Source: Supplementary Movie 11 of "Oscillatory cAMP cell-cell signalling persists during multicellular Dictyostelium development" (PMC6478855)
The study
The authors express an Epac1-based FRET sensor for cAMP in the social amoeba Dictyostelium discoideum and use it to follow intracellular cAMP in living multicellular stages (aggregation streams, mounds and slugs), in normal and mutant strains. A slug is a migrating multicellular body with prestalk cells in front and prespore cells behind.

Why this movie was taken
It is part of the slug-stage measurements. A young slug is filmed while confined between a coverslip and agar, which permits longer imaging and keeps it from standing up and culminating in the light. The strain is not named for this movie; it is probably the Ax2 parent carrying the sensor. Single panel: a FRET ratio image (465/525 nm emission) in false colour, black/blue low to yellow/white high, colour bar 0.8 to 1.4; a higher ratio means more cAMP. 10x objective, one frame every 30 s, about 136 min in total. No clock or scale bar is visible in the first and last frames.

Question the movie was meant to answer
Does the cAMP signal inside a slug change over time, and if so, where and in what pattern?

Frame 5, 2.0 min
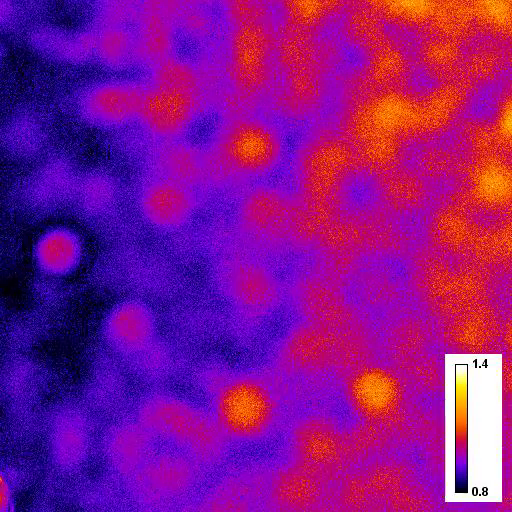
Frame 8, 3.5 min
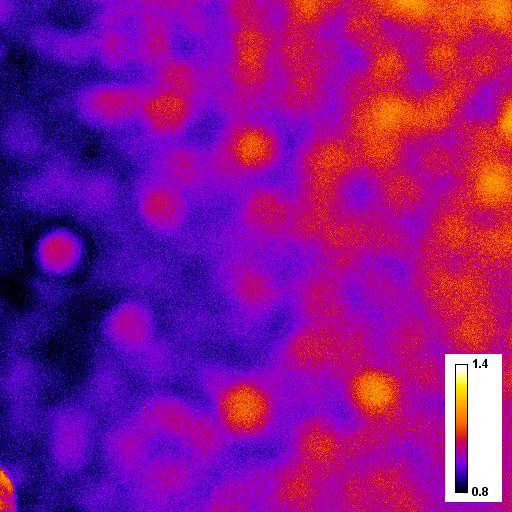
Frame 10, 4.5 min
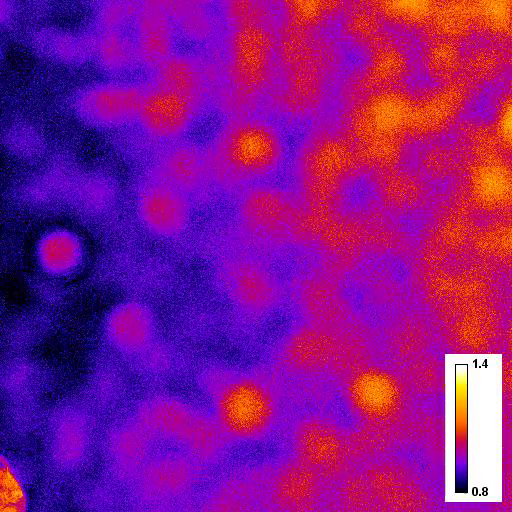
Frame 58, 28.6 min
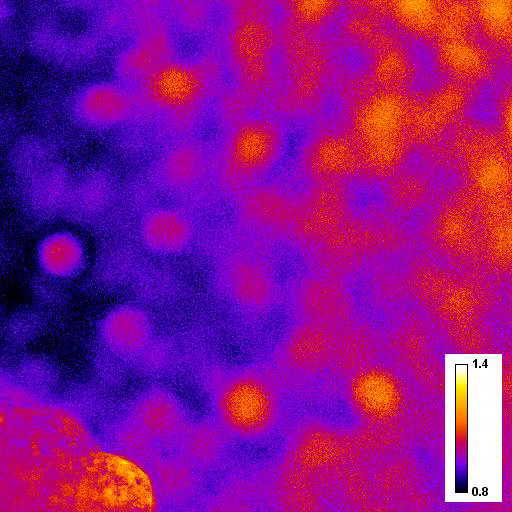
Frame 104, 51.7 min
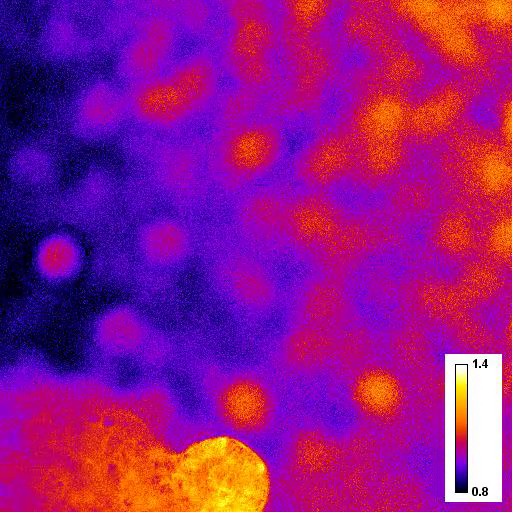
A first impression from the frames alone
The nose advances in surges phase-locked to its cAMP pulses. Seen: in the closely sampled cycles near 24-28 min and 47-51 min the nose moves fastest at its cAMP peak and slowest near its trough. My earlier analysis gave both a period near 4.4 min between 15 and 52 min. Inference: each pulse may trigger crawling, or one clock may drive both. A third option is mechanical: tissue compression during a surge could alter secretion or the optical path and so feed back on the ratio. Timing alone cannot separate these.

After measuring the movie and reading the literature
Slug nose surges in step with cAMP pulses
In one confined young Dictyostelium slug, the front edge speeds up and slows about threefold every 4.4 minutes in step with the cAMP pulses of its tip (11 of 11 cycles), but two other slugs show different timing, and no test here says which drives which.

No experiment here blocks or imposes cAMP pulses in a moving slug, so cause is untested. What can be seen is timing.

The front of this young slug does not glide. It surges, and for 11 of 11 cycles between 15 and 61 min each surge peaks within half a minute, one frame, of a cAMP peak in the tip; each slowdown falls equally close to a trough. Both rhythms have a period near 4.4 min. The nose moves about 7.6 px/min at the peaks and 2.6 at the troughs. Because the period is nearly constant, these cycles are not independent, and one of three row bands is not significant alone.

A brighter nose could merely look further forward. A simulated nose moving steadily under the real brightness changes gave almost no false surging. Texture inside the slug surges too, by about 1.4 px/min just behind the nose and 0.5 further back, while the cAMP swing hardly weakens along that length and arrives later. So the ratio is probably not a by-product of motion, though thickness was not measured. The texture just behind the nose leads the ratio by half a minute, and in the late body the phase is inconsistent.

Other slugs do not repeat the in-phase timing (0 of 2). In Movie 14, 6 of 6 slowdowns fall within a minute of the steepest drops in cAMP, but speed leads the ratio by about a minute. Movie 13, a freely turning slug, has the opposite sign over about four pulses. The slugs differ in confinement, age and labelled cells, which may matter. 'Fastest at the cAMP peak' is thus a statement about one animal.

The simplest reading, inferred, is that slugs keep the aggregation-stage habit of moving in bursts with each wave. Feedback from movement onto cAMP remains possible, especially where speed leads.

The source paper plots cAMP for this slug but no speed (Fig. 7), and compares speed with cAMP only in stream cells (Fig. 4). The nearest opened paper, PMC6345914, reports slug cell velocity oscillating every 5.3 min with no detectable slug cAMP oscillation, and near-zero lag in tight mounds. What is left as new is the phase of nose speed against measured cAMP in one slug. Dormann and Weijer 2001, which by its title concerns periodic movement in slugs, could not be opened. This is a modest extension of known biology. Imposing pulses at another period, and asking whether the nose follows, would test it.

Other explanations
1. Edge artefact, brightness moving the apparent edge. Against: synthetic test, cc 0.05; interior flow has the same rhythm. About 0.03.
2. Motion or thickness changing the ratio. For: widefield, two wavelengths, and no background subtraction stated for this movie (Methods). Against: ratio swing is similar (SD 0.042-0.045) 200 px back, where speed varies about 0.5 px/min, and arrives about 1 min late. The legend of Fig. S2 says oscillations survive background subtraction, but in aggregating cells, not slugs. Thickness was not measured. About 0.1.
3. Independent mechanical rhythm of the same period. For: the main slug's period is nearly constant, so it cannot exclude this alone. Against: the 6 unevenly spaced slowdowns of Movie 14 (3.5-10.5 min apart) match ratio falls. About 0.07.
4. Surges feeding back on cAMP. Not excluded: speed leads ratio in Movie 14 and just behind the main nose. About 0.2.

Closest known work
Nearest opened: PMC6345914 (Hashimura 2019; passages). Same: cell velocity and cAMP share a period, nearly in phase in early aggregation and tight mounds (0.29 and 0.15 min); slug cell velocity oscillates at 5.32 +/- 1.09 min. Different: it detected no slug cAMP oscillation and so gives no slug phase.
PMC6478855 (source, opened): same slug and cAMP oscillation; speed-cAMP lag only in stream cells.
What is left as new: the phase of nose speed against measured cAMP in one slug, plus a different phase in a second.
Dormann and Weijer 2001 (Development, 'Propagating chemoattractant waves coordinate periodic cell movement in Dictyostelium slugs'): citation only, not opened; it may already describe periodic tip movement.
PMC11829771 (optogenetic cAMP control): abstract opening only, a tool for the causal test.

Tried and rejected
Edge artefact: rejected by synthetic edge and interior flow. Stage drift: rejected. 'Fastest at the cAMP peak' for all slugs: rejected. 'Speed follows the rate of change of cAMP' for all slugs: rejected (main cc 0.03). First Movie 14 edge followed an inner, ratio-dependent boundary; replaced by the outer edge, both results reported. Row tracking after 63 min: unreliable, though it ran against the claim. Movie 12 file as a stalled-slug control: contents do not resemble Fig. 7c,d, not used.

